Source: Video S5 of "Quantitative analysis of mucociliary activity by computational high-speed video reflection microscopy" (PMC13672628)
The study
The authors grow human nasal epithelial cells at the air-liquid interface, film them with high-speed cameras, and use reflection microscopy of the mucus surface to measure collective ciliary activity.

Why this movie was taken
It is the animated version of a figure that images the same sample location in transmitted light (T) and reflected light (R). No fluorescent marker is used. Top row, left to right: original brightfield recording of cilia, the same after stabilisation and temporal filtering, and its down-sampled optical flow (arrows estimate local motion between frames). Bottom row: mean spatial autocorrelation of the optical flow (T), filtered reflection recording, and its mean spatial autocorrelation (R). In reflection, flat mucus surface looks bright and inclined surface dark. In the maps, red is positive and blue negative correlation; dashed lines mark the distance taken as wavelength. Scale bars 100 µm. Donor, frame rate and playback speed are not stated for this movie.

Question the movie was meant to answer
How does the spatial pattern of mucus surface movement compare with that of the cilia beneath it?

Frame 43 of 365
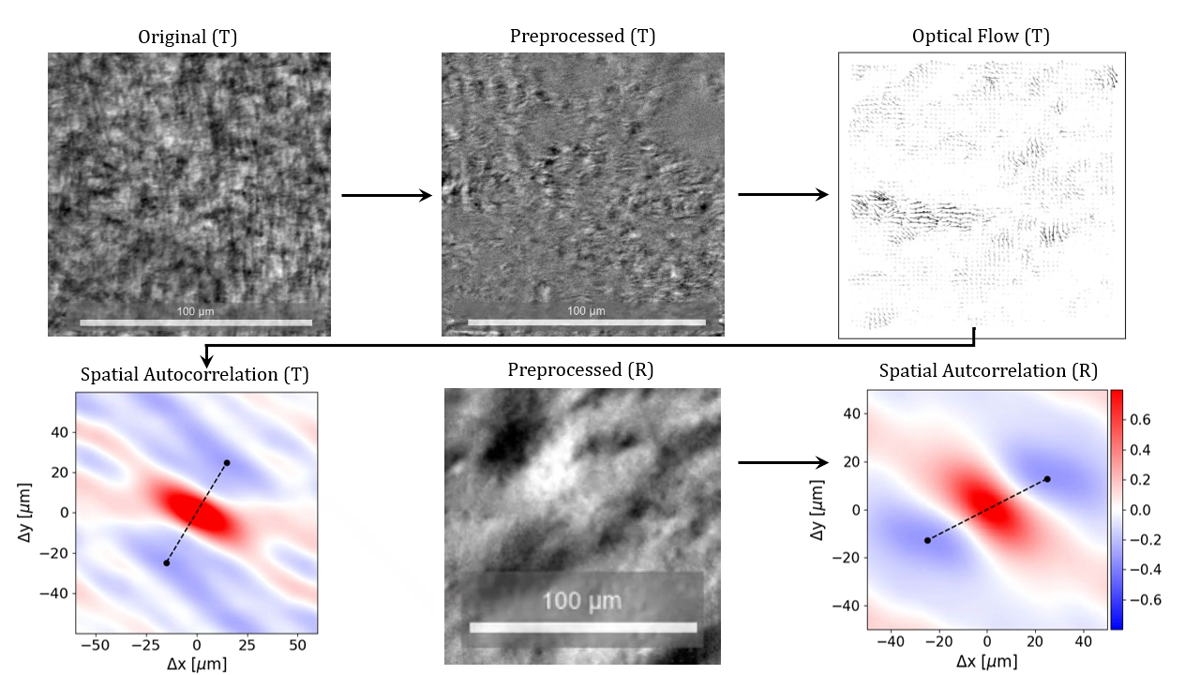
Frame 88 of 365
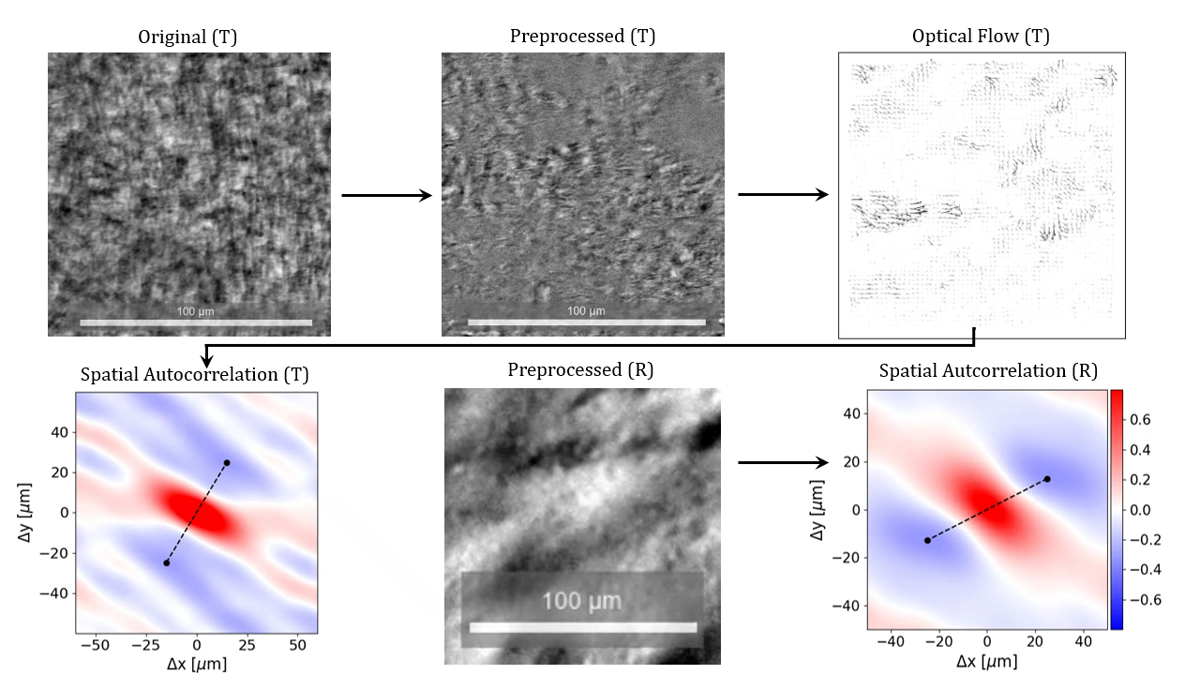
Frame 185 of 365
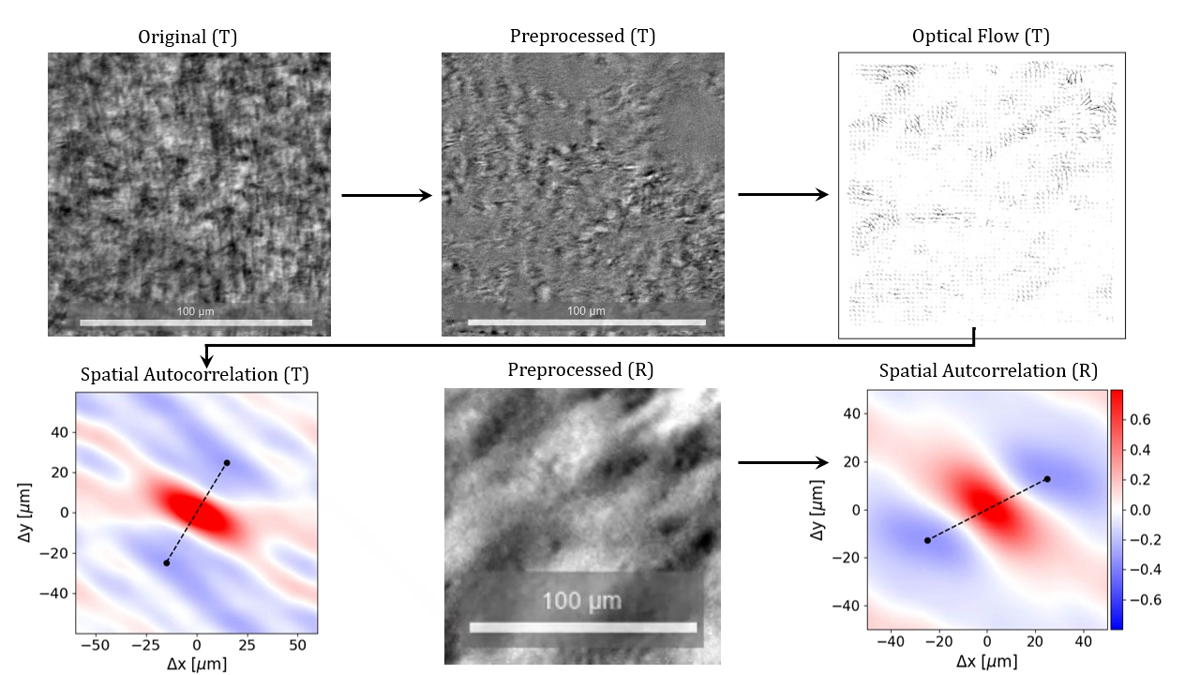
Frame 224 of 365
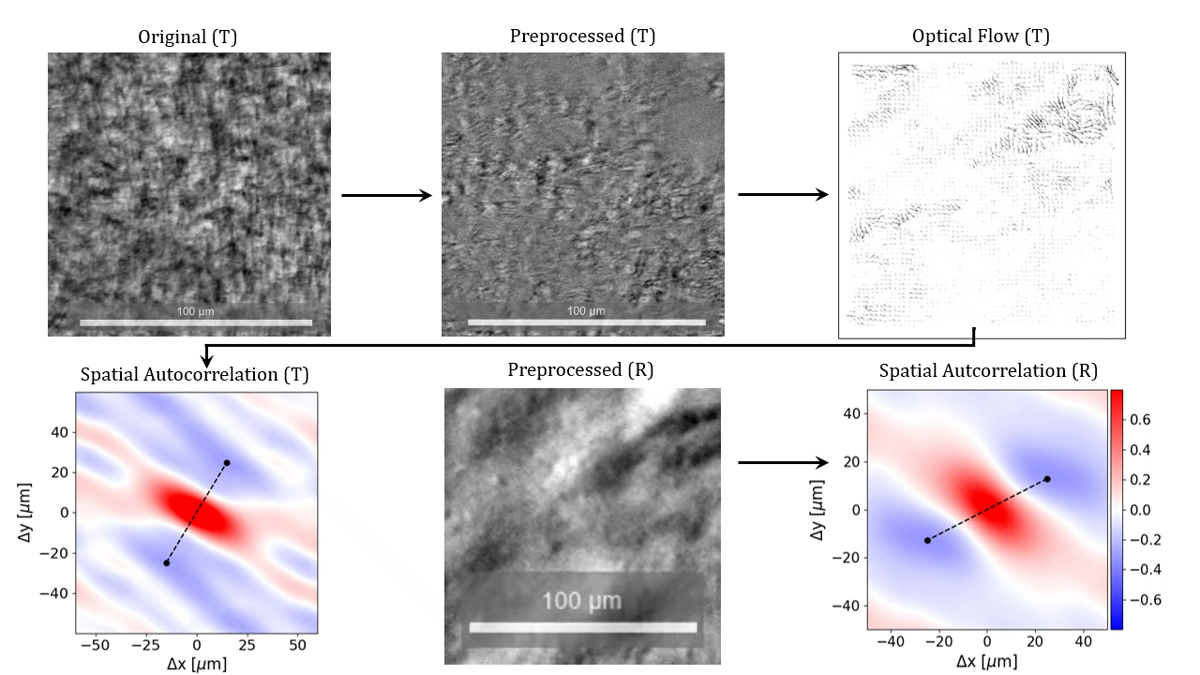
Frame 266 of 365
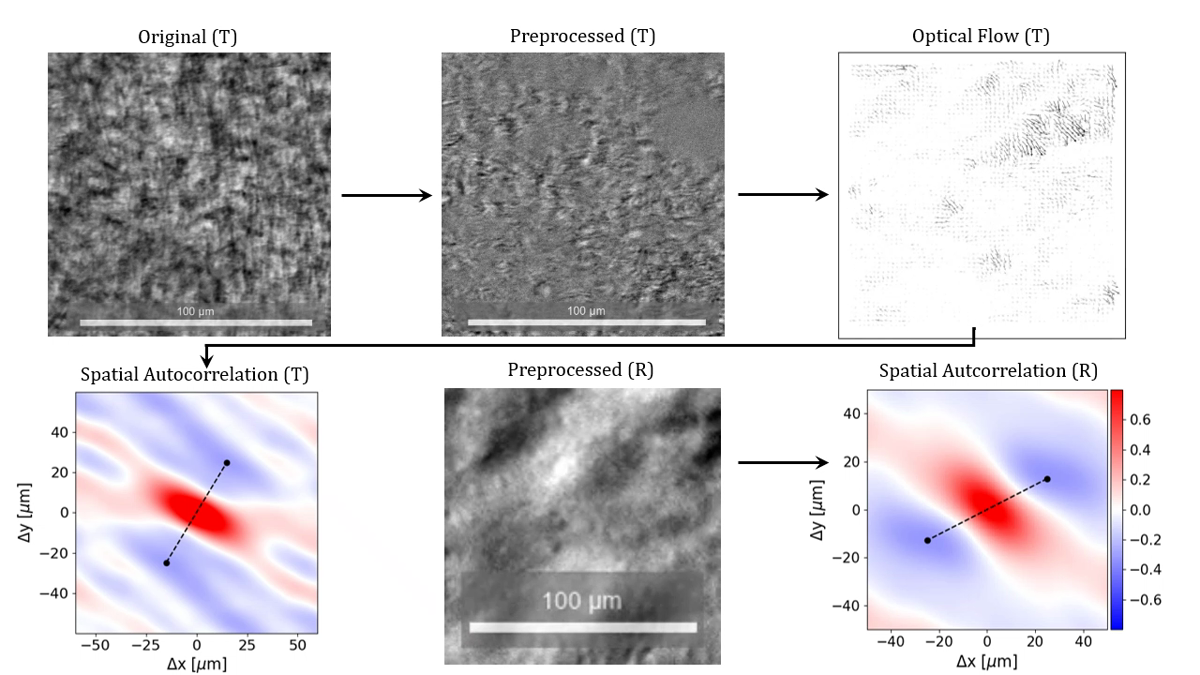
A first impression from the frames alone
The mucus ripple appears to slip phase when its local swing collapses, like a wavefront dislocation. Seen: the kymograph shows strong flat/steep alternation early, a collapse near frames 146-190, then recovery. Read by eye, flat (bright) phases fall near frames 23, 65, 109, 157, 202, 245, 287 and 331, about 44 apart. Steep (dark) phases slightly further along the line fall near 3, 40, 79, 121, 157, 194, 231, 271, 312 and 352, about 39 apart. The two sequences nearly touch at 157 and then come back with a different lag, so one part of the line seems to gain about one cycle on the other. Established: in wave physics, phase is undefined where amplitude reaches zero, and wavefronts can be created or lost there. Inference: the weakening noted earlier would then be a defect passing through or forming in the mucus wave, where patches with slightly different frequency or direction meet, and not only a temporary loss of contrast. The surface afterwards alternates more in place, so the defect may mark a change of wave pattern.

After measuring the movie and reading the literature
Neighbouring mucus ripple patches slip by one beat
In one clip of airway mucus, two neighbouring patches of the surface ripple slip past each other by one full beat while the ripple between them briefly dies, but such slips occur about as often as in a random wave with the same spectrum.

The first reader saw the mucus ripple weaken in the upper left of the reflection panel and suspected that one part of the surface gained a beat on its neighbour. It did. Along the reconstructed line the upper rows beat about 7.1 times between frames 25 and 345 and the lower rows about 8, and the two patches slip by 0.99-1.09 cycle in 15 of 15 filter settings. The ripple between them nearly vanishes in a narrow node that shifts from about row 438 to row 465 between frames 140 and 230, while rows above and below keep swinging. Brightness, sharpness and fine-texture shift show no matching jump.

Phase is undefined at points on this line, as proposed. The two points in the reader's window, near frames 159 and 173, have opposite sign and cancel. They enclose an extra dark phase in a strip only a few micrometres high, which is what the reader counted. It is visible unfiltered, but as a pair of singular points it is clean in only 6 of 15 filter settings. The lasting change lies near frame 229 and appears in 15 of 15.

The event is not special. In this panel 38 of 98 patch pairs slip by most of a cycle, as in random fields with the same spectrum. In the two other filtered movies it is 74 and 75 of 208 pairs, again at the random level. Deep local collapses are as common as in random fields here, though rarer than random in the other two movies, and singular points are somewhat fewer than random in all three. So real waves are slightly more ordered, but this slip needs no cause of its own. I find no support for a discrete change of wave pattern.

The cause is untested. The mucus patches peak at 45.8 and 38.5 frames per beat, which would suit two patches of different rhythm. But the cilia flow at the same positions peaks at 43.8 and 44.4, so a ciliary mismatch is not shown. The two recordings appear not to be simultaneous, so the cilia at the moment of the slip cannot be examined. Mucus thickness was not recorded, and no immotile control was examined.

The paper describes wavelets fading in space and time and attributes lost coordination to phase, beat direction and mucus more than to frequency. I found no phase map or slip in its text or full supplement; its figures could not be opened. Full-cycle slips are published for Volvox and model rotor chains. What remains is one more example, on airway mucus, of a known kind.

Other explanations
(1) Slip driven by two ciliary patches of different frequency: about 12%. For: mucus peaks at 45.8 and 38.5 frames; these predict one slip per about 240 frames (about 305 if cycle counts are used), so one in this clip. Against: the flow panel shows no such difference at these positions, though at another time.
(2) A discrete dislocation that switches the wave pattern: about 4%. For: real singular points and a flatter lag before and after. Against: the window's own pair cancels, and random fields slip as often.
(3) Thicker or thinner mucus passing over: about 5%. For: the paper says local correlation varies when thicker or thinner mucus passes. Nothing passing was recognised; thickness untested.
(4) Stabilisation, focus or illumination artefact: about 3%. Against: checks. Stabilisation could only be checked on the already processed movie.
(5) Loss of contrast with no phase change: about 1%. Against: slip of 0.99-1.09 cycle in 15 of 15 settings.

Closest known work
PMC4528573 (opened; Volvox) is nearest: metachronal waves broken by recurrent phase defects in which the phase difference between two groups grows by a full cycle, with double spectral peaks and a measured frequency bias. Same: one-cycle slip, double peaks. Differs: flow around a colony, recurrent, linked to frequency bias. Left as new here: one such slip seen on an airway mucus surface, not shown to recur at its site. PMC6097603 (opened; model rotor chains): slips, wobbles and net phase drift. PMC9940908 (opened; zebrafish): waves change over time, and simulated waves are said to show defects. PMC8827335 (opened; same imaging, animal airways): disordered wave field. PMC8196168 (abstract only): phase singularities appear ubiquitously in wave fields.

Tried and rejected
Matching R to cilia flow: global coherence 0.065 as displayed, 0.025-0.206 for flips and rotations; flow amplitude shows no matching collapse. A ciliary frequency difference between the two patches: not found. Slips faster than 0.5 cycle in 60 frames: 52 of 98 pairs against 0.58±0.08 of pairs in random fields, so not in excess. Untapered surrogates (39.7 against 16.6 singular points per frame; deep collapses 0.593±0.039 against 0.516) set aside because edge jumps inflate broad-band power. Frame-by-frame detector controls: plane wave 0, one planted dislocation 1. Surrogates are stationary and cannot copy fixed bright and weak areas; only 3 were run for each of the other movies.

